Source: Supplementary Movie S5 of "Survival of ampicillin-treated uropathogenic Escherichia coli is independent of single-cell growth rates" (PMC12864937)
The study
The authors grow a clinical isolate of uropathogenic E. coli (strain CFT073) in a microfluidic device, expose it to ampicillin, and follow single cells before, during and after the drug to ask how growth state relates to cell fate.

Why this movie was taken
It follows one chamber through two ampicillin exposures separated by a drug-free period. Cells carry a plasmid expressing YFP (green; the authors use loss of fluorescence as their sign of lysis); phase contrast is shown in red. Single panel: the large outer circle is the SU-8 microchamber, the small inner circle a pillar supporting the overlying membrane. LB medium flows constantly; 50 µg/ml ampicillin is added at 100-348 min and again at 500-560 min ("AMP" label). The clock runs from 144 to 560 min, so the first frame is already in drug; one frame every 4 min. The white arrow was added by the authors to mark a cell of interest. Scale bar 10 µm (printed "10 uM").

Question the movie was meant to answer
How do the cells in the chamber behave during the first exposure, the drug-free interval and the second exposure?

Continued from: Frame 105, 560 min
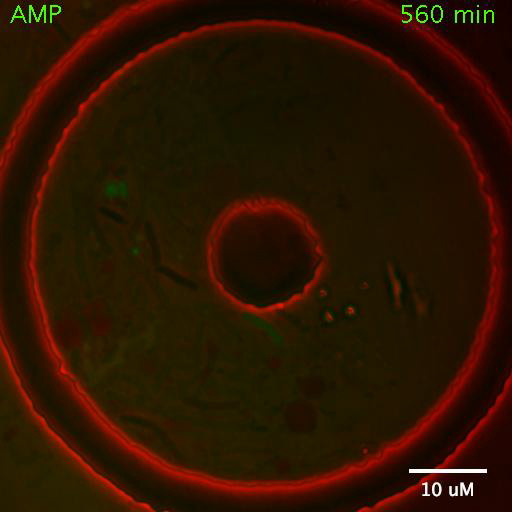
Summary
E. coli resists turgor with a peptidoglycan wall that is continually cut and re-crosslinked. Ampicillin blocks the crosslinking, so cells active in wall growth tend to burst. At 144 min, 44 min into the drug, most of the crowded population was still intact. Lysis began by 148 min, was rapid from about 156 to 220 min, with roughly half the YFP-filled area gone by 172, then continued slowly to 348 min. Many cells bulged before losing YFP, some emptied without a visible bulge, and dark sacculi often remained. The arrowed pair, probably sisters or a nearly divided cell, kept its YFP and its 5.2–5.4 µm length throughout. After drug removal at 348 min it had lengthened by 364 min, reached about 10 µm by 408, and divided by 444 min, giving about 20 rods by 512 min. A second rod resumed growth between 408 and 460 min, while a third intact rod never grew. Ampicillin returned at 500 min. Most of the regrown cells lysed by 528 min and the last by 544 min.

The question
The movie answers this clearly for this chamber. In the first exposure most cells lysed at scattered times, while a few non-elongating cells stayed intact (144, 172, 240 and 344 min). In the drug-free interval the arrowed pair regrew after a lag of about 16 min and founded a microcolony, and one other rod recovered later (364, 408, 460 and 512 min). In the second exposure all the growing descendants lysed within 44 min (540 and 560 min), so survival was not inherited as resistance. Why the pair survived is not answered. It did not elongate under drug, but the movie starts in drug and cannot show whether it was slow beforehand. The authors label it a growing cell, and in a companion movie a cell from a dividing colony also stopped elongating under drug and kept its YFP. Elsewhere, growing E. coli arrested in response to ampicillin and recovered (PMC12074638). Few survivors were followed, and damage from the first dose could add to the second.

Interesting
1. Both units of the arrowed pair survived and restarted together. If they are sisters, or were one cell finishing division, they may have shared a protective state, though a shared location or chance is possible. Confidence is moderate to low with one pair. Tracking lineages from before drug would test whether sisters share fates more often than unrelated neighbours, and whether arrest comes before or after the drug.

2. Intact, YFP-retaining cells diverged after drug: the pair elongated by 364 min, another rod only after 408 min and without visible division, and the curved rod never. YFP retention therefore overestimates recovery. The behaviour is clear; its cause (dormancy depth, damage or death) is not. Membrane-potential or ATP reporters with longer recovery would help.

3. One rod at the pillar shortened from about 10 to 4 µm between 316 and 356 min beside an enlarging sphere, and both vanished together by 376 min. Cytoplasm probably drained through a small wall breach into sealed membrane. Confidence is moderate. Membrane and peptidoglycan labels, with photobleaching of YFP in the sphere, would test continuity.

